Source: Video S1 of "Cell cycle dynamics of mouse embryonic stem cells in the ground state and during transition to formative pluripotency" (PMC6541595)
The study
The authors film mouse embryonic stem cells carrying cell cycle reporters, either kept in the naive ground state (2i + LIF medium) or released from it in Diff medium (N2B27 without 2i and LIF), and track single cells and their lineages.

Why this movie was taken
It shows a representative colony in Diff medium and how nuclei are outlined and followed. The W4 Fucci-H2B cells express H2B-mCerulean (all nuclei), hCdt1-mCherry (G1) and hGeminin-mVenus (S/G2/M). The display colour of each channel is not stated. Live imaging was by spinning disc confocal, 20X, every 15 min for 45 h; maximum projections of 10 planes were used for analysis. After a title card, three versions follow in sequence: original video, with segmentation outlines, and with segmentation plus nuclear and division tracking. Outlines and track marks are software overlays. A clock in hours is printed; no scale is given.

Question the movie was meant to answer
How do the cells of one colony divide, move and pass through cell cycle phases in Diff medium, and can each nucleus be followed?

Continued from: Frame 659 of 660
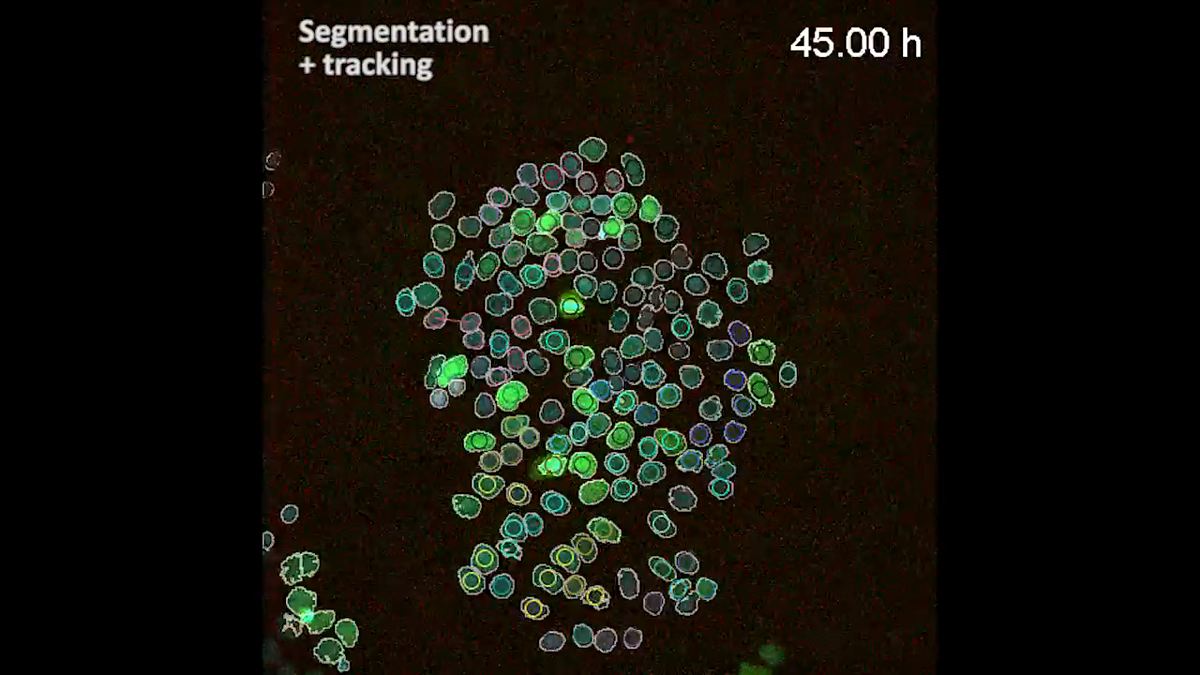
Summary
These mouse ES cells proliferate fast after losing 2i + LIF. H2B follows chromatin, hGeminin accumulates over hours in S/G2, and APC/C probably clears it within about half an hour at mitotic exit. From about ten nuclei in the main cluster plus smaller groups, the cells pass through loose mitotic waves near 7-9, 20, 30-33 and 39-44 h; the drops in hGeminin are spaced about 12, 12 and 10 h. Single cells followed from birth to division take about 11-16.5 h early and 9-13 h later, so cycles may shorten, though few were measured. Mitosis usually takes about an hour. hCdt1 is clear in about a quarter of the group's nuclei at 21 h, almost none of about eighty at 33-35 h and about a tenth at 42 h, consistent with a short and possibly shortening G1; elsewhere G1 is longer in 2i than in serum (PMC7013234). Some nuclei still stay in G1 for 3-5 h. By about 33 h division and movement, including cells that pass from one group to the other, have made one sheet of about eighty nuclei, which reaches roughly 150 by 45 h with mixed phases. Exit from naive pluripotency itself is not reported by these markers.

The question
The movie answers this partly. Division and S/G2/M are clear: at 41 h (frames 243 and 443) plates, separating chromatids and small daughters lie among hGeminin-filled nuclei. hGeminin level is not a strict phase clock, since a right-edge family divides on a 9-10 h cycle while dim. Cells rearrange and some wander or change group, but many relatives remain neighbours, as the similarly marked family low in the sheet shows at 45 h (frame 659). G1 is only partly readable, because many newborn nuclei never become visibly hCdt1-positive. Most sheet nuclei can be outlined and many linked through divisions (frames 565 and 659), but lower-left outlines are ragged, lower-right nuclei are missed, and projected overlap is ambiguous. Without a 2i + LIF colony here, effects of Diff medium cannot be judged.

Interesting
1. Related cells divide in loose succession, about an hour or more apart, and often in patches. Cycle length may be partly inherited, or neighbours may share signals. The pattern is moderately certain, its cause uncertain. Comparing sisters, cousins and unrelated neighbours, and mixing or dispersing cells, would separate these.

2. One left-hand cell stays condensed in mitosis for at least 2 h (11-13 h), and its compact daughter, born at 13.5 h, takes about 29 h to divide: hCdt1 until about 20 h, then about 21 h of S/G2, migration to the sheet, and mitosis at 42.5-43 h. The track is continuous, so the delay is fairly certain. A p53-dependent memory of long mitosis arrests daughters in G1 in other cells but is reported inactive in mouse embryos until about E7 (PMC11466822), and here both phases are long, so missegregated chromosomes, replication stress or isolation are alternatives. p53, DNA-damage and replication reporters, with isolated cells compared to attached ones, would test this; contact triggering division is speculation.

3. A compact H2B body forms when one of two sister cells collapses at about 12.5 h. It then stays against neighbouring nuclei, which divide at about 20, 31.5 and 42.5-43 h with the body beside them; it overlaps or notches the host nucleus and afterwards lies by one small nucleus. A neighbour has probably engulfed the dying cell and passed it on at division. Healthy cells of mouse blastocysts do engulf apoptotic neighbours (PMC8085119). Confidence is moderate because projection could mimic contact. Membrane labelling, z-stacks, and caspase and lysosome reporters would decide.

